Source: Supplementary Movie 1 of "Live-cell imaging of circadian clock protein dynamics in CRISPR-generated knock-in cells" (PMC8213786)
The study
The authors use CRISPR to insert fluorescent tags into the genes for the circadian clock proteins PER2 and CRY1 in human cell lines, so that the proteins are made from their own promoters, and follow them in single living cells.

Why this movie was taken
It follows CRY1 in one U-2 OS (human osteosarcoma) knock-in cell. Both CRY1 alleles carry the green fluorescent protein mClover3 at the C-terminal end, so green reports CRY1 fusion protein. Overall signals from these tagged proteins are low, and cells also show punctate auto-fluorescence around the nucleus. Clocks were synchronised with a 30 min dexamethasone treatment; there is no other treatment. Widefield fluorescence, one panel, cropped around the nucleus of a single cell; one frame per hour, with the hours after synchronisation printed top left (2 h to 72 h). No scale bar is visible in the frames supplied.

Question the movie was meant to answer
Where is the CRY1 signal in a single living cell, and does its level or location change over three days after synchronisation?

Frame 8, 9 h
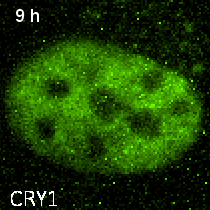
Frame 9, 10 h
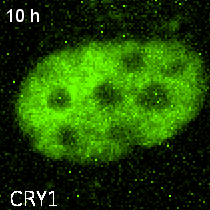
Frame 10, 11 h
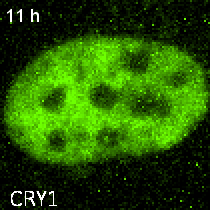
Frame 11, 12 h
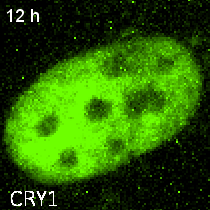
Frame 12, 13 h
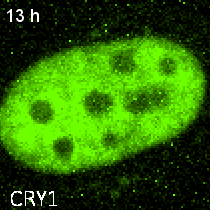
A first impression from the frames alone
Crests fall while troughs rise, which bleaching alone would not produce. Seen: the second crest is lower than the first, but the 53-55 h nucleus is clearly brighter than at 4-6 h or 28-30 h, by more than the modest rise outside it appears to explain. Bleaching lowers both crests and troughs. Inference: the CRY1 rhythm in this cell may itself be losing amplitude about a middle level, so the flat third cycle need not be only optical. Caveats: the first low follows the dexamethasone reset, the second follows division, nuclear thickness may differ, and the first crest is saturated. The notes list damping and bleaching as equal options without using the troughs.

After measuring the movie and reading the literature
Daily protein rhythm flattens; its low barely rises
In one cell the daily rhythm of the clock protein CRY1 becomes shallow on the third day, and about half or more of the apparent rise in its low points is growing background light; the paper already plots this curve.

What could not be tested comes first: there are no raw intensities, z-stacks, cell-free fields or bleach controls here, so causes are inferred. The movie is one cell.

In this nucleus CRY1 rises and falls strongly on days one and two and hardly at all on day three. The first reader saw the lows brighten as the crests shrank. On screen that is right: 65.5, 64.2 and 100.1 units at the three lows. The surroundings brighten too, and early background is clipped to black, hiding how much. After a censored fit the lows are 66, 57 and 76. Background is about 70% of the rise over the first low and 47% of that over the second.

Is the residue, +15% and +33%, biology? Measures disagree. The edge step rises (49, 44, 63); the nucleolar step does not (53, 43, 46). The nucleolar measure drifts with nuclear shape or focus, so it cannot exclude a modest rise. The second low is also a just-divided, smaller nucleus; area-scaled first and third lows are nearly equal.

Among CRY1 movies a rising corrected low appears in 1 of 3 cells and a shallow third cycle in 2 of 3. Green background rises in 3 of 3 green movies.

The reader's negative claim holds for this 1 cell: bleaching strong enough to flatten the third cycle should have pulled the low far down, and it did not fall. Partial bleaching is untested.

The paper already plots this. Fig. 2b shows lows of about 110, 150 and 209 for this cell. The 19-cell mean has a higher third low. CRY1-luciferase populations, which need no excitation light, show falling crests and rising troughs in 2 of 2 clones. That goes against calling the pattern purely optical, although desynchronising populations do this without any cell damping. Across 92 cells, day-three CRY1 peaks are not lower than day-two peaks (p=0.06), which argues against general single-cell damping. The published traces were background-subtracted and detrended; detrending may have lifted late lows, an inference the fits allow but do not prove.

Nearest outside work read, PMC3315561, reports amplitude varying about 37% between cycles in single fibroblasts without damping. An ordinary shallow cycle over a rising background is the best reading, at about 75%. What is new is only how much of the displayed rise is background.

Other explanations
Real relaxation of this cell's rhythm to a middle level: for, corrected low +15/+33%, edge step, Fig. 2b; against, rising low in only 1 of 3 cells, nucleolar depth flat, and across 92 cells day-3 CRY1 peaks are not lower than day-2 (delta +0.04, p=0.06; Fig. R1). About 15%. One cell over three cycles cannot separate it from chance variation.

Bleaching alone: contradicted in this cell. Bleaching as a contributor: untested.

Post-mitotic dilution lowering the second low: for, division at 27 h, smaller nucleus, and area-scaled first and third lows nearly equal. Likely contributes (about 50%).

Focus or thickness change: the drift in nucleolar contrast relative to signal suggests it happens; size and direction of its effect on brightness untested. About 30% as a material contributor.

Per-frame display rescaling: unlikely, background noise SD stays 20-23 in nearly every frame.

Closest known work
Nearest: PMC8213786 (source, opened). Same cell plotted in Fig. 2b, and the same crest/trough pattern in CRY1-Luc populations in Fig. 4c. What is left is only the split of the displayed rise into background and residue, a technical point.

PMC3315561 (passages read): mouse PER2::LUC fibroblasts, 80 cells, six weeks; amplitude CV about 37% between cycles, no evidence of single-cell damping; population decline attributed to desynchronisation. Same: irregular single-cell amplitude. Differs: species, protein, luciferase.

PMC2776301 (passages read): single fibroblast data cannot decide between damped and self-sustained clocks. Same question; differs in reporter and detrending.

Abstract only, not opened: PMC10192398, PMC12218236, PMC4654518, PMC7425987.

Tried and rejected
Plain mean of outside pixels as background: biased by clipping, replaced by a censored fit. That fit inside saturated nuclei (12-18 h) gave impossible values (300-1585), not used. Nucleolar depth as a decisive haze-free test: withdrawn as decisive after a check, because its ratio to signal drifts even where background is low. Noise variance: background SD stays about 21 while its level rises about 38, so the rise lacks the expected extra shot noise and its source (medium, autofluorescence, camera offset) is open. PER2 troughs: not measurable. Literature on green drift: nothing decisive.

